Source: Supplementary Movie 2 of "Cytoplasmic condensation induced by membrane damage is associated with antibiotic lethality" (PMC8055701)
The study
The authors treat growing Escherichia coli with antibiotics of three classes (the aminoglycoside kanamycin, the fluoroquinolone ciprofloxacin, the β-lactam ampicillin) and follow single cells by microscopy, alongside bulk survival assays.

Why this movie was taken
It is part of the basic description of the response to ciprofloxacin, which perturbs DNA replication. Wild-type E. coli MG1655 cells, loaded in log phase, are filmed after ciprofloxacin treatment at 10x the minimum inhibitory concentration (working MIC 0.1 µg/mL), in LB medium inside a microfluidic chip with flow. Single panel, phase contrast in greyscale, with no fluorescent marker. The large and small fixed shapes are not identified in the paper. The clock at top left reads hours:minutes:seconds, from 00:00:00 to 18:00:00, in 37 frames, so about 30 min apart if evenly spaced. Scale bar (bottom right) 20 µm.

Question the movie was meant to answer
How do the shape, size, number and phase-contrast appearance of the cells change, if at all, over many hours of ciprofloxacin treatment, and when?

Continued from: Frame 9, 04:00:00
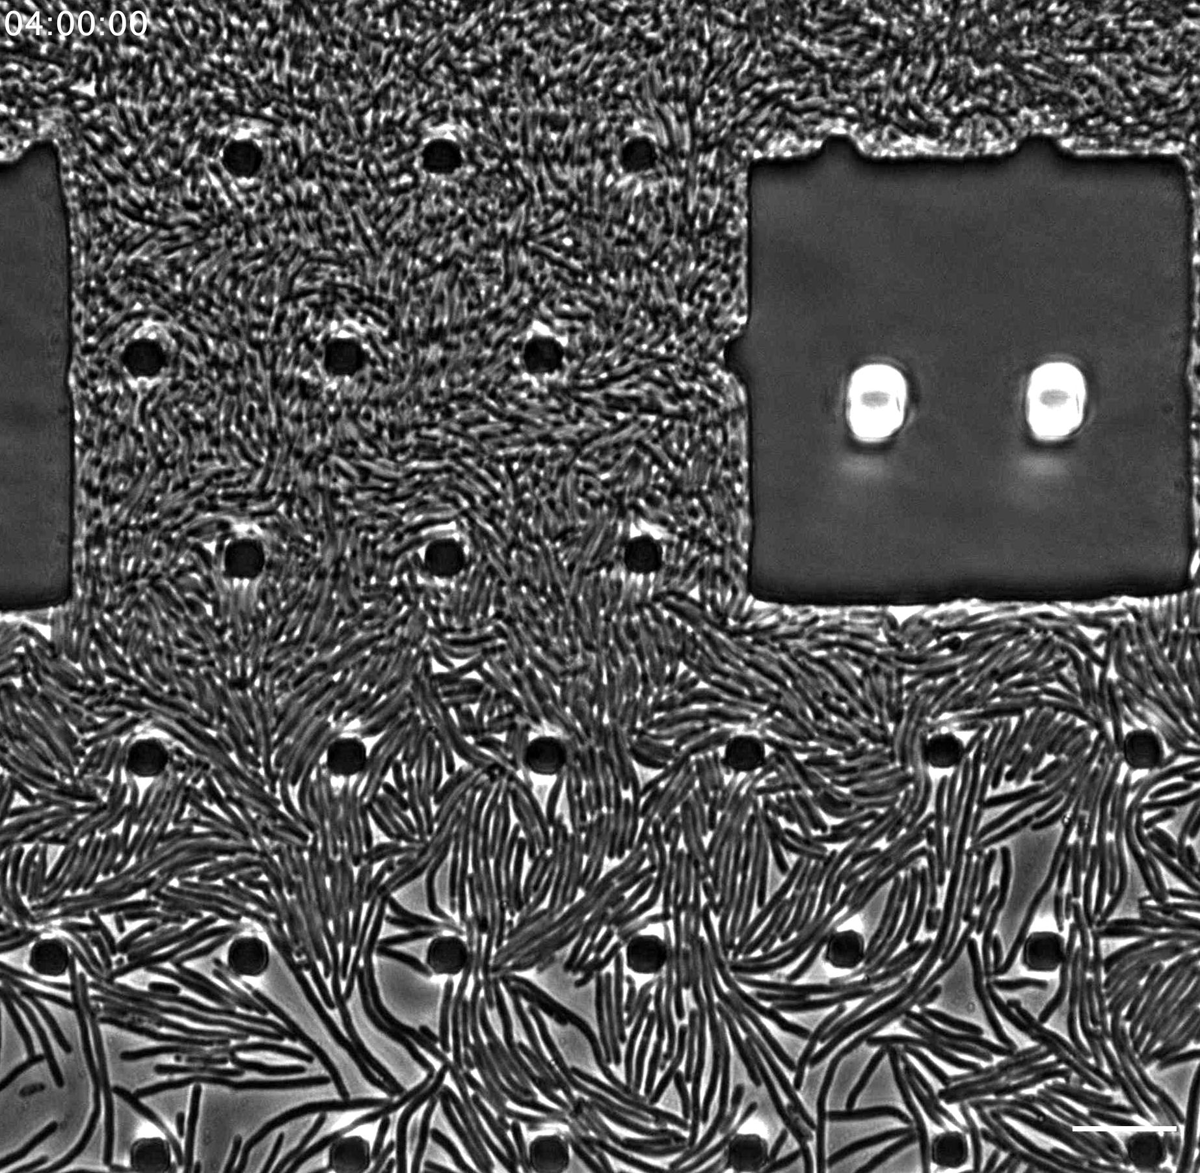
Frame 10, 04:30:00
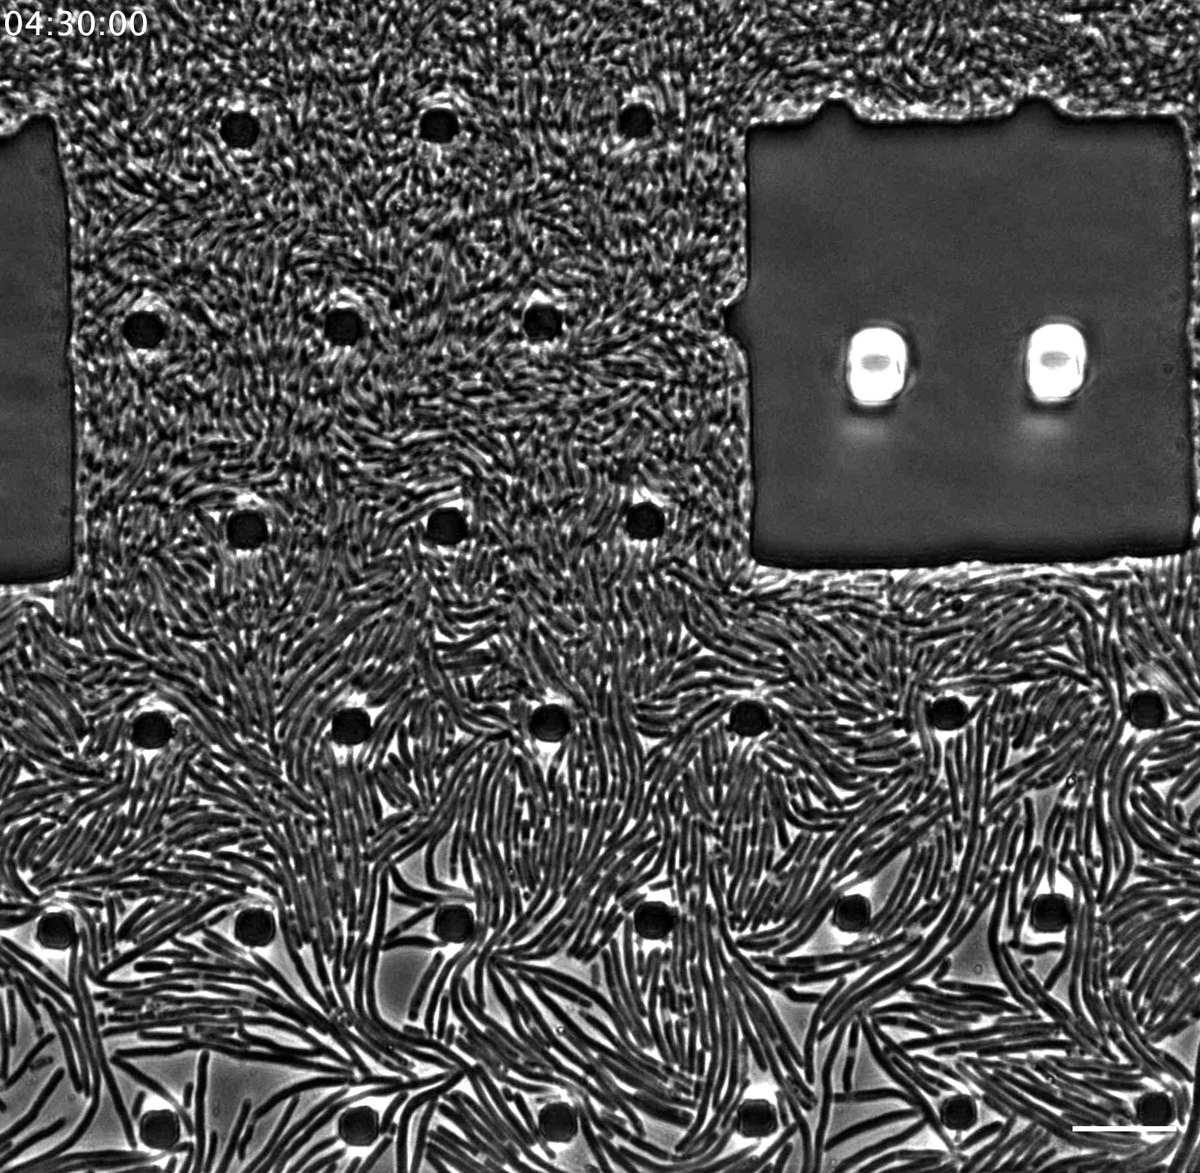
The ciprofloxacin-treated cells enter a new phase: their dense cytoplasm starts to break up along the rods. At 04:00 most long cells among the lower posts are dark from end to end. By 04:30 grey stretches as wide as the cell, flat-edged rather than pinched, interrupt many of them, and such breaks become about four times as common there. A long rod lying across an open pocket seems to gain one in place. Late division would be expected to leave narrowed poles, so cytoplasm retracting or condensing inside a continuous envelope is more likely. Water loss or leakage through a damaged inner membrane could cause that, but no membrane or cytoplasmic label tests it.

Elongation probably continues too, since long, smooth rods press into shared, curving bundles. It is no longer the only response, and short dark pieces can no longer be taken for separate cells.

Posts and cells shift together by about 6 µm with a slight rotation, so the chip moved in this interval, and a change in flow or medium at the same time cannot be excluded as the trigger. The dense sheet still looks like mostly short rods, though stacking would hide such breaks. Cells have not faded as a whole, so this is not widespread lysis.

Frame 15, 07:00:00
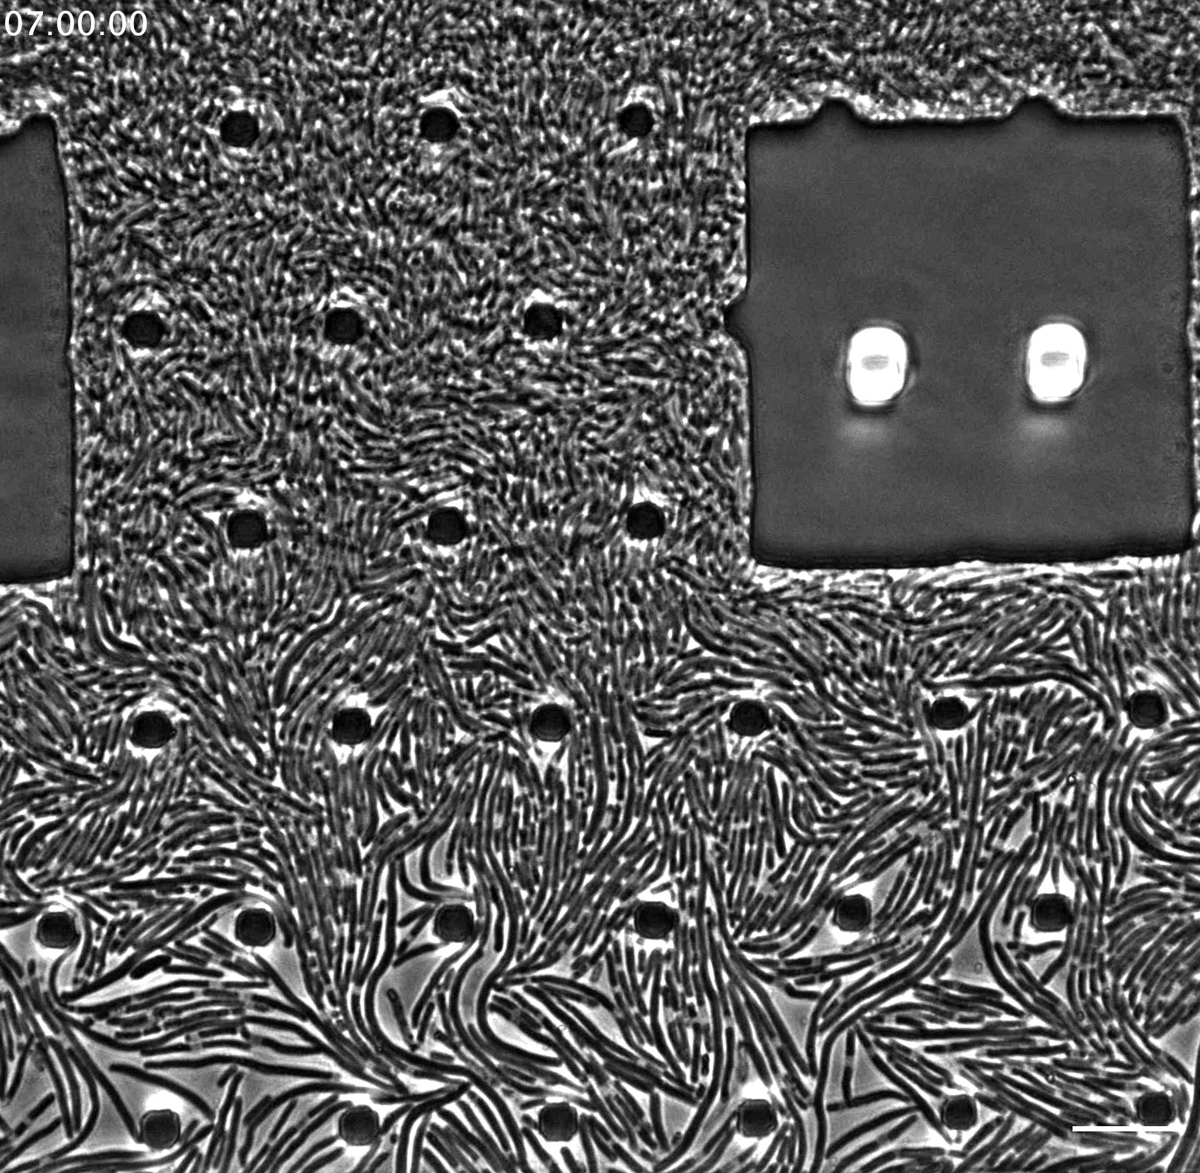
Growth in the ciprofloxacin-treated population slows almost to a stop while the breakup of the cytoplasm spreads. Among the lower posts the typical movement of cells, apart from drift, falls from about 0.4 µm in the half hour to 05:00 to about 0.15 µm in the half hour to 07:00, although at LB rates 2.5 hours would allow several mass doublings. Beside the central lower post, long cells bow into an S-shaped bundle by about 05:30, probably buckling under growth or sliding, then change little. The elongation I described up to 04:30 therefore did not persist.

The pale breaks become nearly twice as common over this interval, with most of the rise before 06:00. In a rod standing free in an open pocket, a pale window of about 1.5 µm separates two dark pieces that stay in line although nothing presses on them. That favours retracted cytoplasm within one envelope over a completed division. The window is still a little darker than the medium, so some material probably remains inside.

Loss of growth and loss of a continuous cytoplasm run together, which could reflect membrane damage or collapsing turgor after drug damage. Starvation in the crowd could also stop growth. The dense sheet barely changes, and most cells keep dark contents, so this is not widespread lysis.

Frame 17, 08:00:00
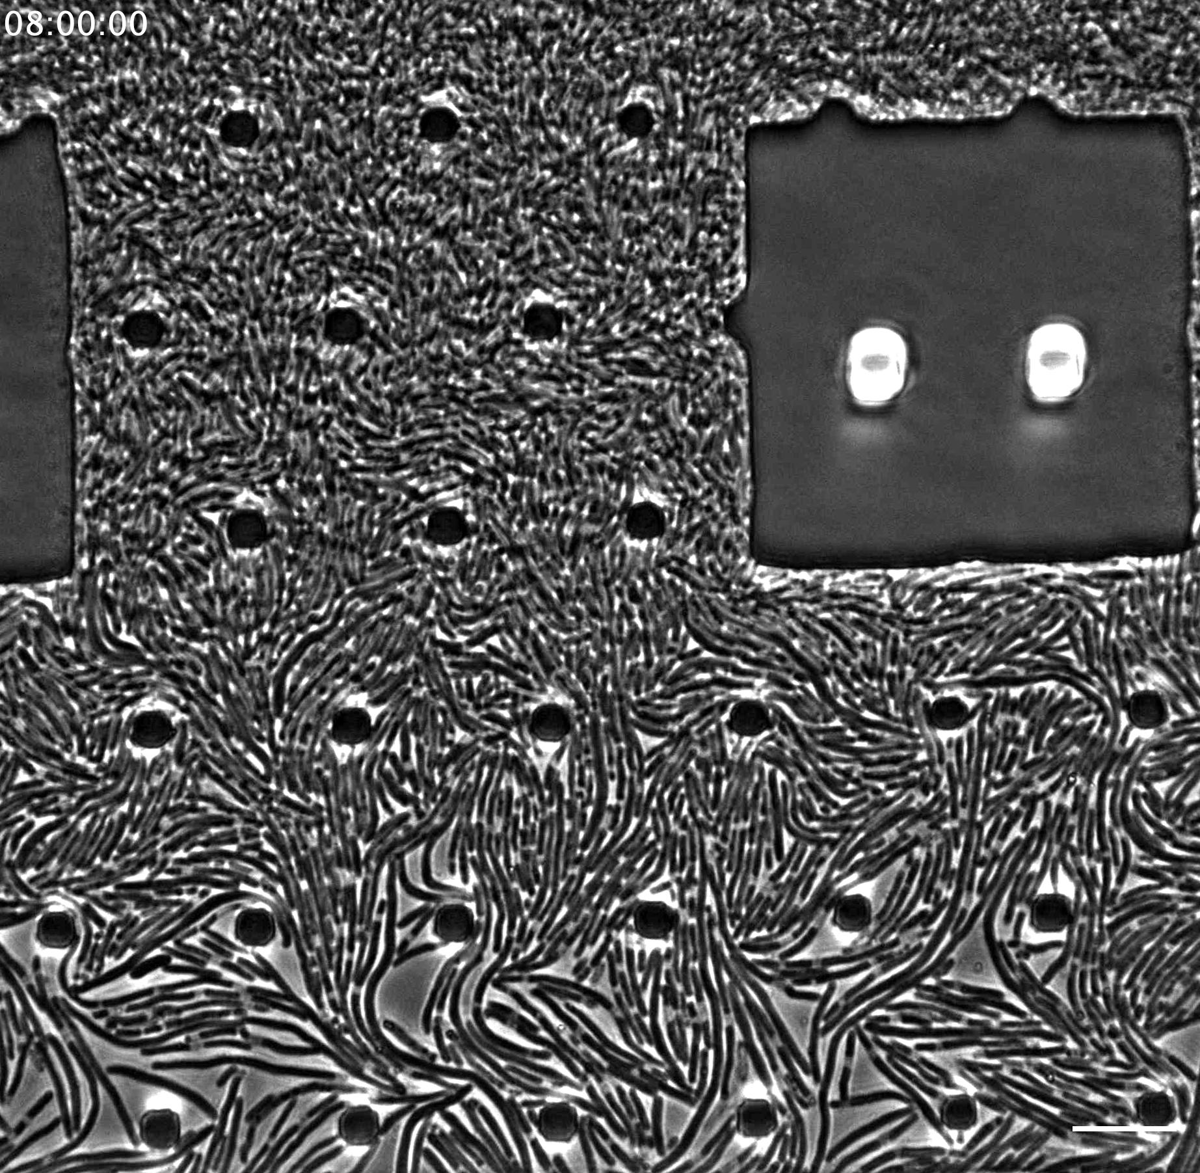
The ciprofloxacin-treated population is now close to growth arrest. Over this hour most filaments and bundles among the lower posts keep nearly the same length, curvature and neighbours. Cells adding mass even at a fraction of the LB rate should have closed the remaining pockets or buckled the bundles further. The pocket beneath a central lower post instead opens slightly, because a short rod lying across it at 07:00 swings over and rests close to the neighbouring bundle by 08:00. That is passive movement of a loose cell.

The pale breaks along the cells have stopped multiplying and mostly stay put, and the dark segments between them do not lengthen. In the rod standing free in an open pocket, both pieces remain in line across a window of about 1.5 µm. The cytoplasm has probably settled into retracted pieces inside old envelopes, with no renewed growth or division. Drug damage and starvation of crowded cells remain possible causes of the arrest.

Most cells, including the longest, still hold phase-dark contents, so lysis is not widespread. Yet a broken-up cytoplasm means that dark no longer equals undamaged, and neither shows viability.

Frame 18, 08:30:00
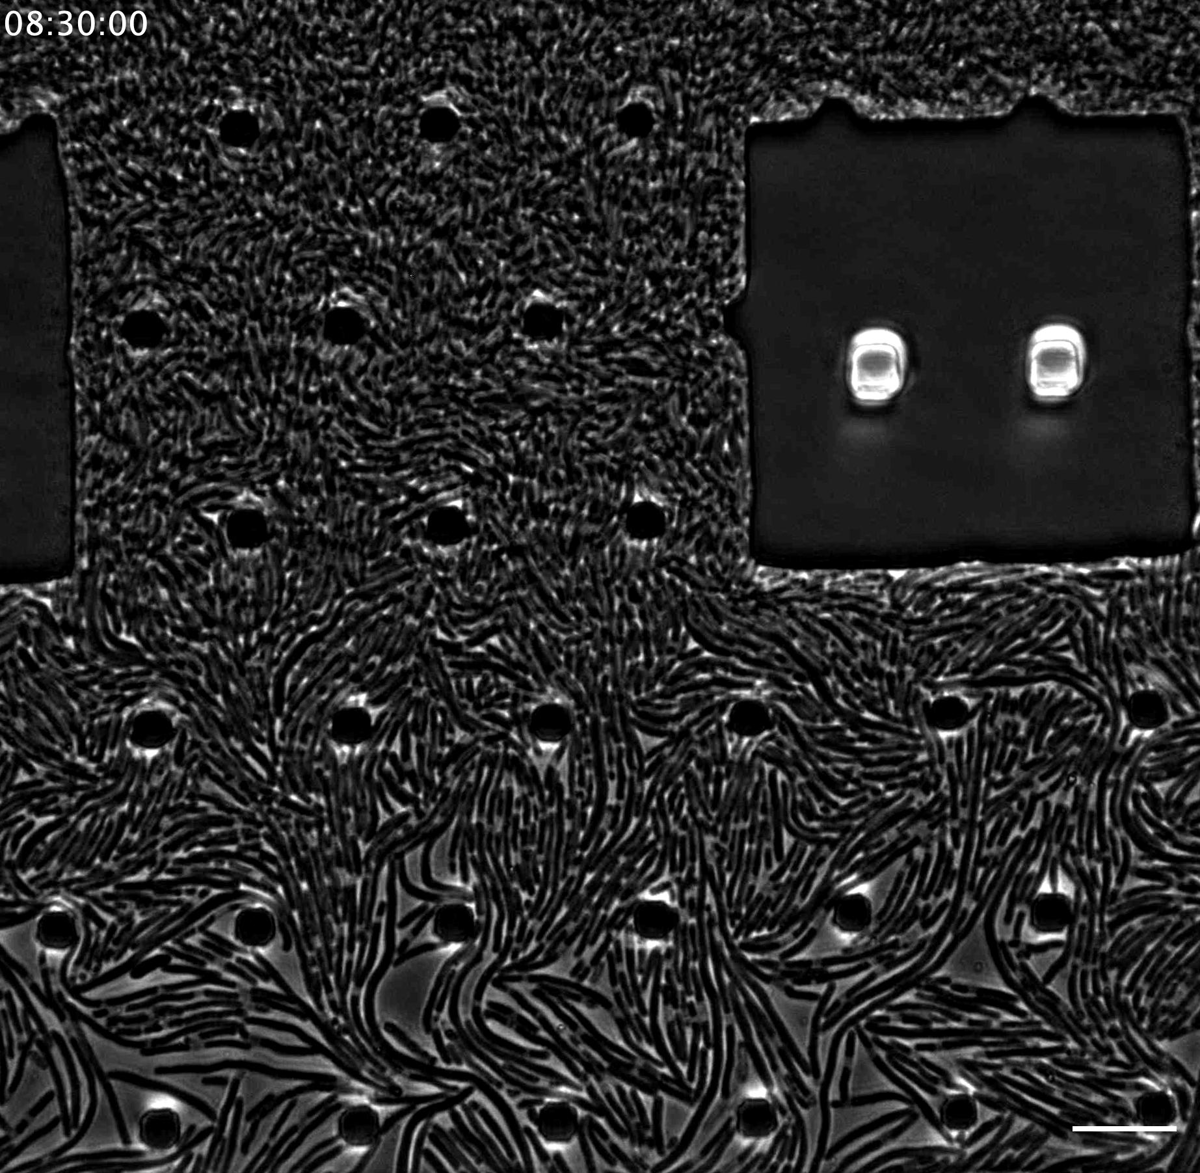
The ciprofloxacin-treated population stays in near-complete growth arrest. Filaments curving around the lower posts keep their course and neighbours, the pockets beside them neither close nor widen noticeably, and the short rods lying next to individual posts remain in place. With no detectable elongation or buckling over a period longer than a typical LB doubling time, net envelope and mass synthesis must be very slow. The breaks along rows of cells also persist in the same places, so there is no sign of a new round of division.

Cells and fixed structures darken together, so this is an exposure or display change, not denser cytoplasm, and subtle shifts in cell density cannot be judged across this interval. Most resolvable cells still contrast clearly with the medium, so no wave of lysis has begun. Damage-limited synthesis and starvation under crowding still cannot be separated, and dormant cells would look the same as dead but intact ones.

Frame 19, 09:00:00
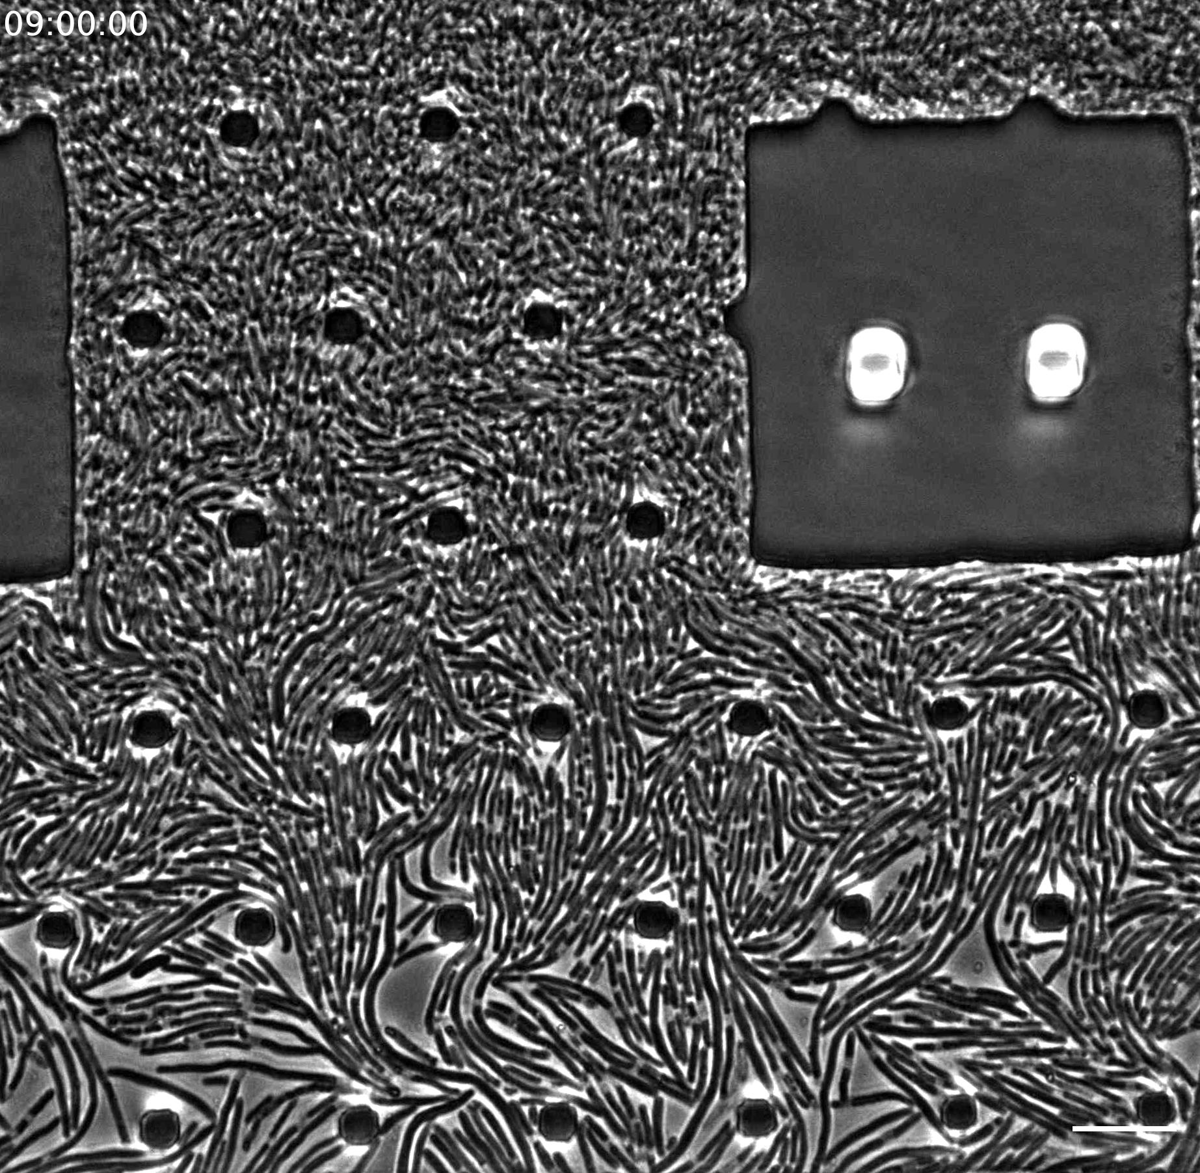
The ciprofloxacin-treated cells remain in near-complete growth arrest, with no sign of either recovery or a collapse in integrity. Filaments curving between the lower posts, the neighbouring open pockets and the short rods lying against individual posts keep their lengths and arrangement. Cells making net mass would have lengthened or buckled in this confined space, so whatever metabolism remains is not supporting measurable growth.

The brightening includes the fixed structures, so it reverses the earlier exposure or display change and is not a loss of cytoplasmic density. Most resolvable cells still stand out as phase-dark, which argues against widespread lysis.

The breaks persist in place. In the rod standing free in an open pocket, the window is now almost 2 µm long and as bright as the surrounding medium, where at 05:00 it was about 1.4 µm long and still darker than the medium. The two dark pieces have stayed in line. Slow emptying of one stretch of an envelope, as cytoplasm draws back to either side, fits this better than medium between two separated daughters. Without a membrane marker that remains an inference. Damage and starvation both still explain the arrest.

